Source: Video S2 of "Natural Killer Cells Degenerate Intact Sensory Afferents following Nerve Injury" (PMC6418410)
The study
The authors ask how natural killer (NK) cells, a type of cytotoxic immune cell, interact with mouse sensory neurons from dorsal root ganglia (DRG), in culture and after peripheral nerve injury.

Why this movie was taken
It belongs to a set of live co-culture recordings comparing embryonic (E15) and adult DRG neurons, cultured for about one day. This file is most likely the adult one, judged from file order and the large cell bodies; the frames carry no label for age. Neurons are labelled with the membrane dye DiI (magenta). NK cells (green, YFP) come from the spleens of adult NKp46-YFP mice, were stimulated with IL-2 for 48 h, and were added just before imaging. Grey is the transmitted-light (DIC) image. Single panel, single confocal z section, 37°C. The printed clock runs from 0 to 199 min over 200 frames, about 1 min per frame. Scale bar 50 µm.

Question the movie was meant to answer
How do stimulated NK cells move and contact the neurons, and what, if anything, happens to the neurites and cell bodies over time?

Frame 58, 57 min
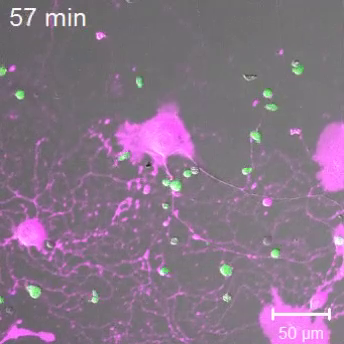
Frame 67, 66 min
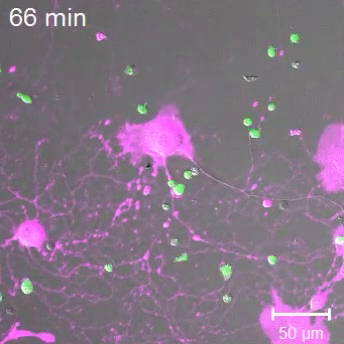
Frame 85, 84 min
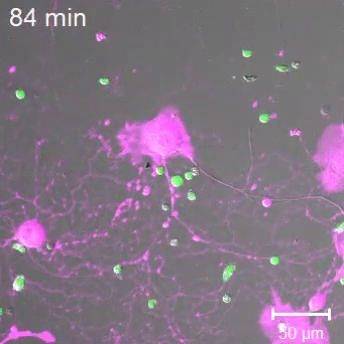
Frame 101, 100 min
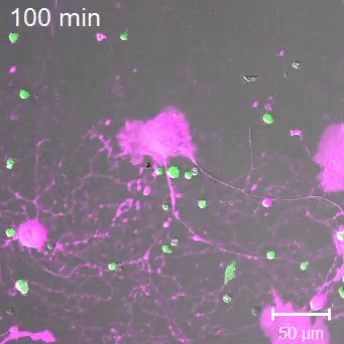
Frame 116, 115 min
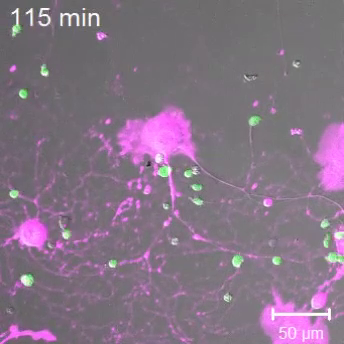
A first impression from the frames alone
An NK cell appears to strip membrane from a fine neurite tip, carries the bead off, then drops it. Frames: the thread beyond the NK cell is smooth at 57 min. A DiI-positive bead forms at the NK edge at 62-63 min and brightens while the thread fades. By 77-84 min bead and NK cell have moved off together, leaving a gap. The cell releases the bead at about 111-113 min and the bead stays behind as a separate fragment. Established: lymphocytes can take membrane from target cells (trogocytosis), and cytotoxic attack or calcium entry can bead axons. Inference: a bead that grows as the thread fades suggests membrane was gathered mechanically rather than the axon breaking up along its length. The loss stays local and the proximal branch survives, which is unlike spreading degeneration. This is one event, without an NK-free control.

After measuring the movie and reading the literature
Nerve thread parts where an immune cell sits
In one event, a very fine nerve-cell thread parts where a killer immune cell is sitting, and the outer piece becomes a bead that shifts about next to that cell for roughly half an hour and is then left behind; whether the cell caused the break is not tested.

This is one event on one thread, and no NK-free recording, z-stack or readout of force, calcium or degranulation at the site exists to say what caused it.

The side branch right of the central neuron ends in a hair-thin thread touched by NK cells from the first frame. One cell settles on it by about frame 50. At frames 63-64 a DiI-positive bead appears just beyond that cell, away from the neuron, and grows nearly fourfold by frame 76. By frames 69-76 the inner thread ends in a free tip where the cell had been. The thread had parted at the NK position and its inner part survived in transmitted light.

The first reader's outline holds; several details do not. At frames 66-68 the bead lay about 9 µm from the cell, having moved outward ahead of it. That suits rounding or recoil of a cut end better than membrane being gathered. From frames 77 to 112 bead and cell travel together, and after the cell leaves the bead stays put. The step correlation is weak (r=0.36) and may be inflated, because green signal hides magenta. Bead signal also rose and fell.

The thread is near background in this plane, so its membrane cannot be traced into the bead. DiI in the stem also fell, so the claim that loss stayed local is weakened. Membrane theft is unsupported: the departing cell carries no more red/blue signal than its neighbours.

The same cell returns to the stub at about frame 120. A second swelling grows there, the stub bends, and the cell moves off without a break. So of two long contacts by this cell, one went with a break and one did not, and at least two other NK cells lay along the thread without a break at their positions. One of these, or a third that brushed past at frames 62-66, could have contributed. In the one comparable movie, embryonic, NK cells visibly haul DiI processes, in two or three episodes picked by eye.

The paper reports contact-dependent fragmentation and truncated adult neurites, and calls adult membranes largely intact here. Passages and figures examined do not describe pulling or bead dragging. Nanotube retrieval of targets by NK cells and nibbling of axons by microglia are known.

I judge this a local NK-associated neurite break followed by displacement of the fragment: a new case of a known kind, cause open.

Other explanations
(1) Cytotoxic or calcium-driven local degeneration, the bead being a spheroid later bumped by the cell. For: the paper reports NK contact then calcium events and fragmentation, and Video S4 is titled local axon degeneration in adult neurons; stem DiI also falls. Against as the whole account: shared travel and stub bending. About 20%. (2) Another NK cell contributed: one lay near the outer thread (about y 105) until frame 78-80 and one touched the site at frames 62-66, just as the bead appeared. Against: the break lies at the long-staying cell, and the bead then travels with it. About 12%. (3) Spontaneous retraction of a thin tip. For: no NK-free control. Against: position and timing, second swelling at the next contact. About 10%. (4) True trogocytosis, membrane kept by the NK cell. For: NK cells are known to do it (review abstract). Against: after release the cell's red/blue excess (11, 26, 18 at frames 118, 122, 130) lies within that of other NK cells (about -17 to +38); the test is crude, with no positive control. About 5%. (5) Focus change, thread intact in another plane. Against: stable free stub tip in transmitted light, displaced bead. About 3%.

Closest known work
Nearest: PMC6418410 (source; passages and figures opened): same cells, contact-dependent fragmentation and truncated adult neurites. Left as new: one timed view of a single thread parting at an NK contact, with the bead moving with the cell, and a second non-breaking swelling. PMC12853809 (opened, passages): human NK cells fragment distal iPSC sensory axons, partly through NKG2D; endpoint images, nothing returned on pulling. PMC3480409 (opened, passages): NK nanotubes help retrieve motile target cells; not neurites. PMC7963485 (opened, passages): microglia take up axon label in vivo; no retained label is seen here. PMC9960285 (opened, passages): CD8 T cells pause on and move along neurites. PMC13382340 (opened, passages): regulatory T cells with DRG neurons, pro-growth. PMC8231098, PMC9184626, PMC10869718: abstracts only.

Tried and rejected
DiI conservation between thread and bead: untestable, thread near background. DiI retained in the NK cell: not above other NK cells, crude test. Step correlation: positive but weak and open to occlusion bias; position correlations weak. Tether recoil on release: release motion was sideways and slightly farther from the supposed anchor, so withdrawn as evidence. 'Loss stays local': weakened by the fall in stem DiI. mmc2 tracking followed one pull (frames 36-46), then lost it and ended in a script error; other episodes rest on viewing. Identity of the long-staying cell is assumed through frames 63-67, when a second cell touches it and the two merge in segmentation.

